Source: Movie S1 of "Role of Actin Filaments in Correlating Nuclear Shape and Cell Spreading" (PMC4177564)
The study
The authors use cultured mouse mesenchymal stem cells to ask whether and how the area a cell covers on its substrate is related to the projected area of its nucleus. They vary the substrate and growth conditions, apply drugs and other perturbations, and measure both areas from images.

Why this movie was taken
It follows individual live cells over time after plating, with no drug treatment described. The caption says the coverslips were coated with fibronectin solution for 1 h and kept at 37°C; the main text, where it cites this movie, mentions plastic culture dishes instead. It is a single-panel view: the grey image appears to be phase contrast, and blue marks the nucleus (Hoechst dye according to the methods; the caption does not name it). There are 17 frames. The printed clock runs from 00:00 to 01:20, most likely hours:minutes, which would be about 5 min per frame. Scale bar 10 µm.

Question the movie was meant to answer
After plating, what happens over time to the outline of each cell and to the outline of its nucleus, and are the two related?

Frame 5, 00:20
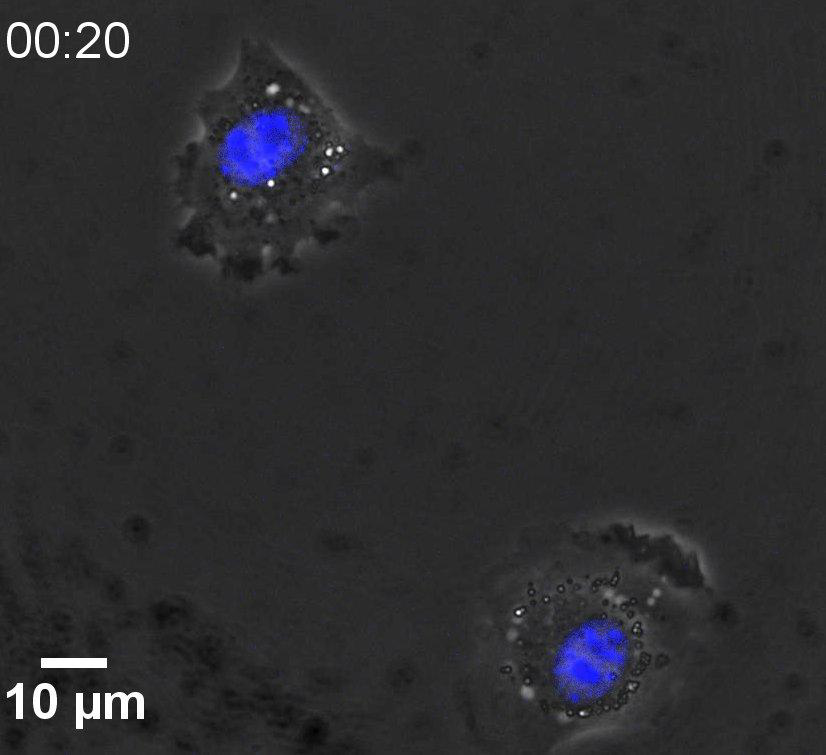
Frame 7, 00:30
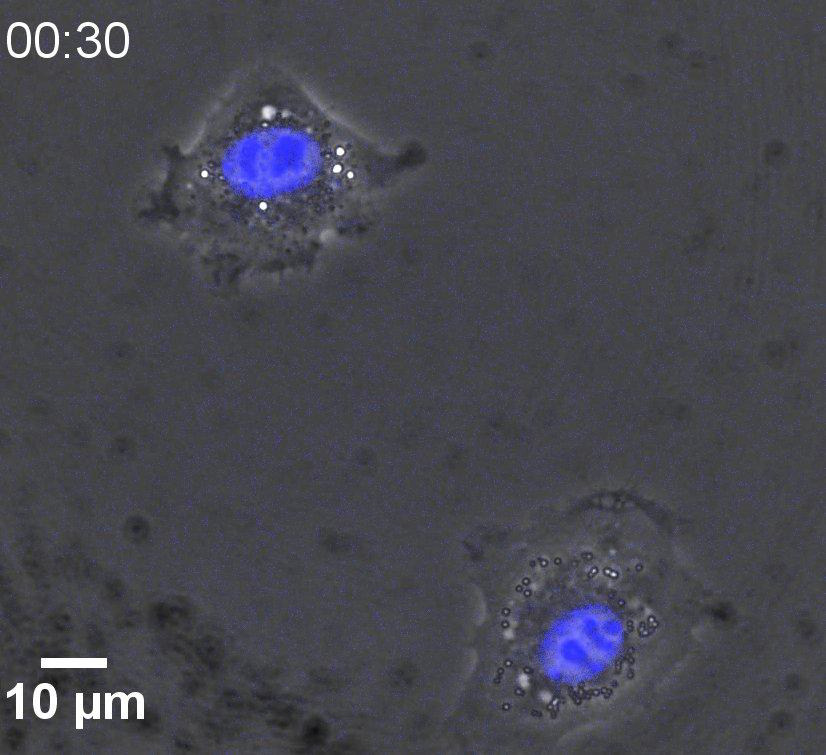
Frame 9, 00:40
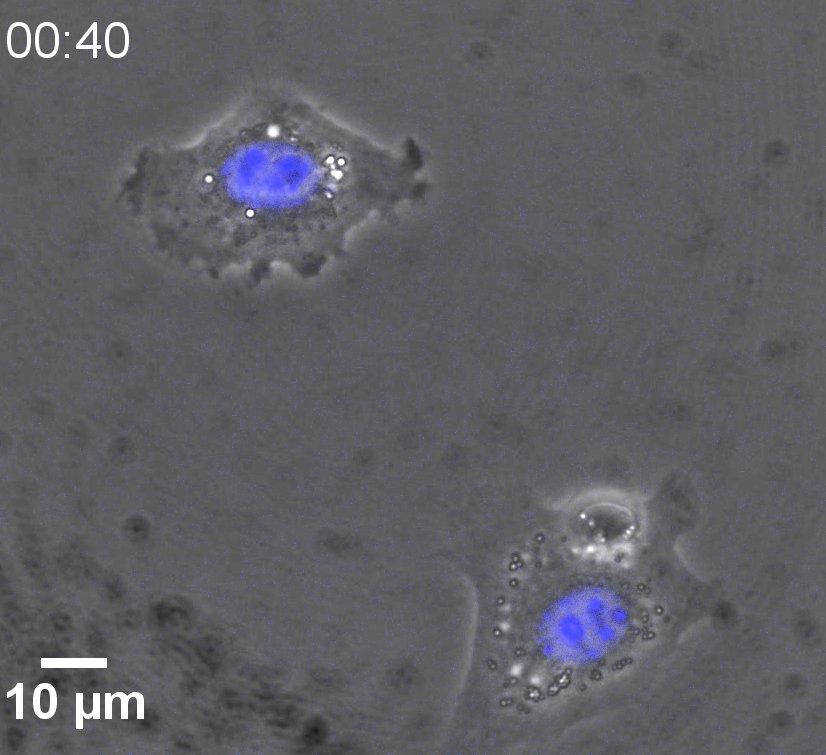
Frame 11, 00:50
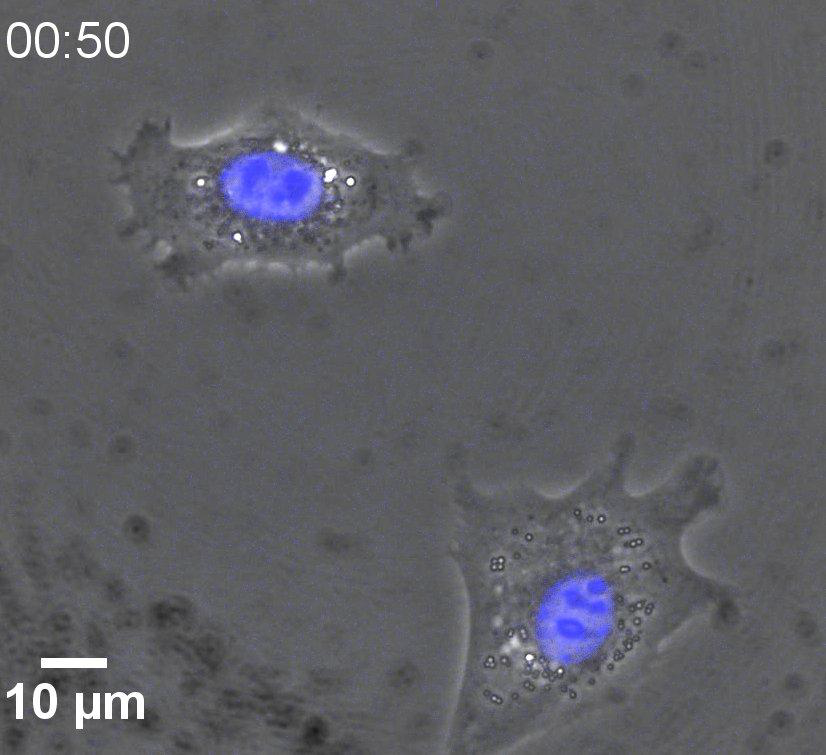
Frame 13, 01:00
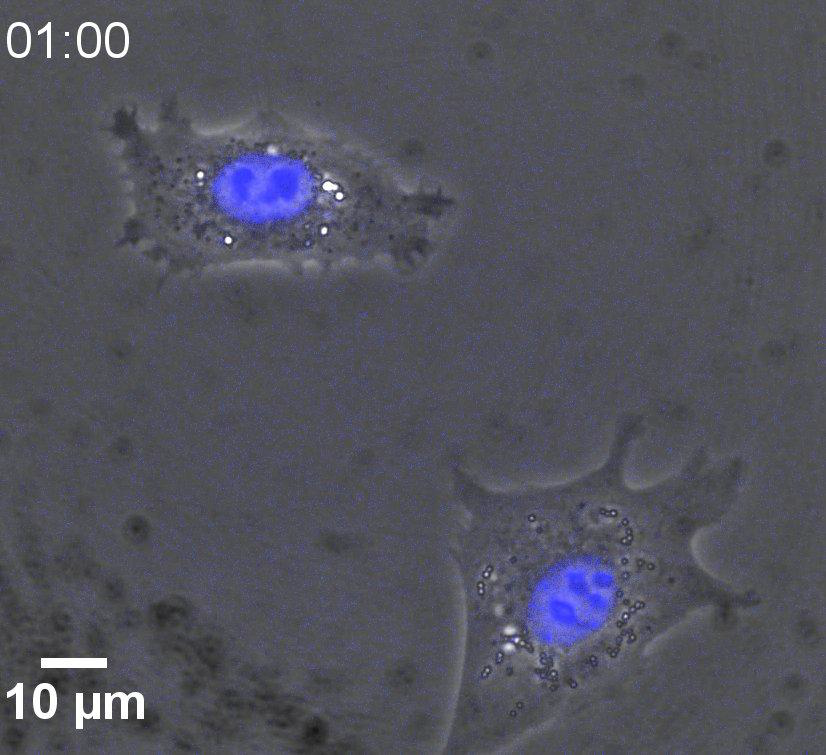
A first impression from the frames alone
The nucleus swings back and forth as a unit instead of settling on one orientation. The nucleolar pattern of the lower nucleus turns roughly 30° one way from 00:20 to 00:40, about 40° back by 00:50 (mostly within 00:40-00:45), then about 20° the first way by 00:55, and the nucleoli keep their arrangement. The upper nucleus, by contrast, makes one large turn and then almost stops. Nuclear rotation driven by dynein, microtubules or actin flow is known in other cells. Large reversals during spreading suggest a fluctuating torque or an elastic tether winding and recoiling, but that cause is a guess.

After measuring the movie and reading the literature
Nucleus swings to and fro in spreading cell
In one of two freshly plated stem cells, the nucleus turned about 35 degrees one way over 20 minutes, swung about 43 degrees back within 10 minutes, turned about 21 degrees the first way again, and then nearly stopped.

In 1 of the 2 nuclei in this movie, the lower one, the nucleus swings to and fro, reversing twice. What turns it is untested: there is no cytoskeletal label, inhibitor, height or finer sampling, and no other undrugged spreading movie.

The nucleoli form an asymmetric pattern in phase contrast, so the angle can be read without the saturated blue overlay. Registration gives about 35 degrees clockwise from 00:20 to 00:40, 43 back by 00:50 (36 in one 5-min step), and 21 clockwise by 00:55. It then stays within about 10 degrees. The Hoechst outline shows the same three swings (-31, +39, -22), though the two disagree on small steps (10>11: -3 against +6.8). Half-nucleus fits agree, a full-circle search finds one solution, and a synthetic turn is recovered. Background dust does not move. Scale near 1 and step correlations above 0.9 make tilt or rearrangement unlikely. The first reader's angles hold to a few degrees.

The contrast with the upper nucleus is partly right: it turns about 73 degrees clockwise, then reverses by about 12 before quieting.

The best guess is ordinary nuclear rotation under a changing torque as the cell reshapes. The big reversal brackets a bright dome at the upper edge, present only at 00:40, but the second reversal has no dome, so the link rests on 1 of 2 events. In the second reversal nearby granules hardly turn (+3 against -21), hinting at slip; in the first they weakly fit +51, with the nucleus. Those fits are too poor to decide whether cytoplasm co-rotates. Elastic recoil is not excluded, but the nucleus overshoots and rests at a different angle. Rotation does not follow nuclear translation, and 12 steps are too few to call it random.

None of the 4 other movies shows such swings. Compressed nuclei (S4, S5 upper) stay still, the Lat-A cell wanders within 10 degrees, S5 lower is unreliable, and S2 was only viewed. They show a quiet tracker, not a mechanism.

The source paper uses this movie for areas; the term search found no rotation. Fig 2 was available to me only as a legend, and two supplements gave no text. The nearest paper opened reports one-way, actomyosin-driven rotation in isolated Caco-2 cells and notes either-direction rotation in MDCK cells. What remains new is one stem cell nucleus reversing twice within 35 min: real, modest, and needing many cells imaged every 10-30 s.

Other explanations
1. Elastic tether winding and recoiling, about 10%. For: fast return (36 degrees in 5 min) after a slow turn (about 33 in 20 min), small net angle. Against: it overshoots by about 10 degrees, turns back 21 and settles at another angle; 2 reversals are too few to test a fixed rest angle.
2. Cytoplasm or cell body turning with the nucleus, about 10%. For: 5>8 granules fit -6 to -9, like the nucleus; 9>10 weakly fits +51. Against: 8>9 (+12, flat peak) and 11>12 (+3) do not match. The fits are weak throughout (0.39-0.51), so this is not excluded.
3. Tilt or nucleolar rearrangement, about 3%. Against: rigid correlation above 0.9, scale near 1, half-nucleus agreement and matching outline. For: a bar-shaped nucleolus slowly separates, and height was not imaged.
4. Stage motion, display scaling or registration error, under 1%.
5. Aliased one-way rotation, about 1%. It would need about 324 degrees in 5 min, against at most 12 per step in frames 5-9; finer sampling is not available.

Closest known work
Nearest opened: PMC12387757. Nuclei of isolated Caco-2 cells rotate with circulating cytoplasm, driven by actomyosin, about 50 degrees/h, clockwise only, for over 8 h. Same: isolated single cells, nuclear texture tracking, fibronectin among the coatings. Differs: persistent one-way rotation. It also notes that singly isolated MDCK nuclei and whole cells in 3D culture rotate in either direction, and describes Kumar et al. 2014 (actomyosin contractility rotates the nucleus), which I did not open (two guessed ids were not in the collection). What is left as new: only that 1 mesenchymal stem cell nucleus reversed twice within 35 min during early spreading.
PMC6237597 (opened): nuclear rotation in Caco-2 monolayers; no reversals in the passages read. PMC10942803 (opened): C2C12 organelle chirality; nuclear rotation only by citation.
From memory, not opened: Levy and Holzbaur 2008 (dynein-driven nuclear rotation in fibroblasts). Ten searches found no report of reversing rotation in spreading mesenchymal stem cells, but they retrieved this field poorly, so absence is weak evidence.

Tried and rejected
Blue-channel thresholding alone: saturated and rescaled between frames, so support only. Granule-ring registration for co-rotation: peaks 0.39-0.51, undecided. Rotation size against nuclear translation: 0.05 in the lower cell, 0.57 in the upper, no common rule. Lag-1 step correlation: 12 steps, too few. S5 lower nucleus: sums to -26 degrees at correlations as low as 0.48, not used. Background patch 'mid': spurious shifts, probably because the lower cell enters it, ignored.

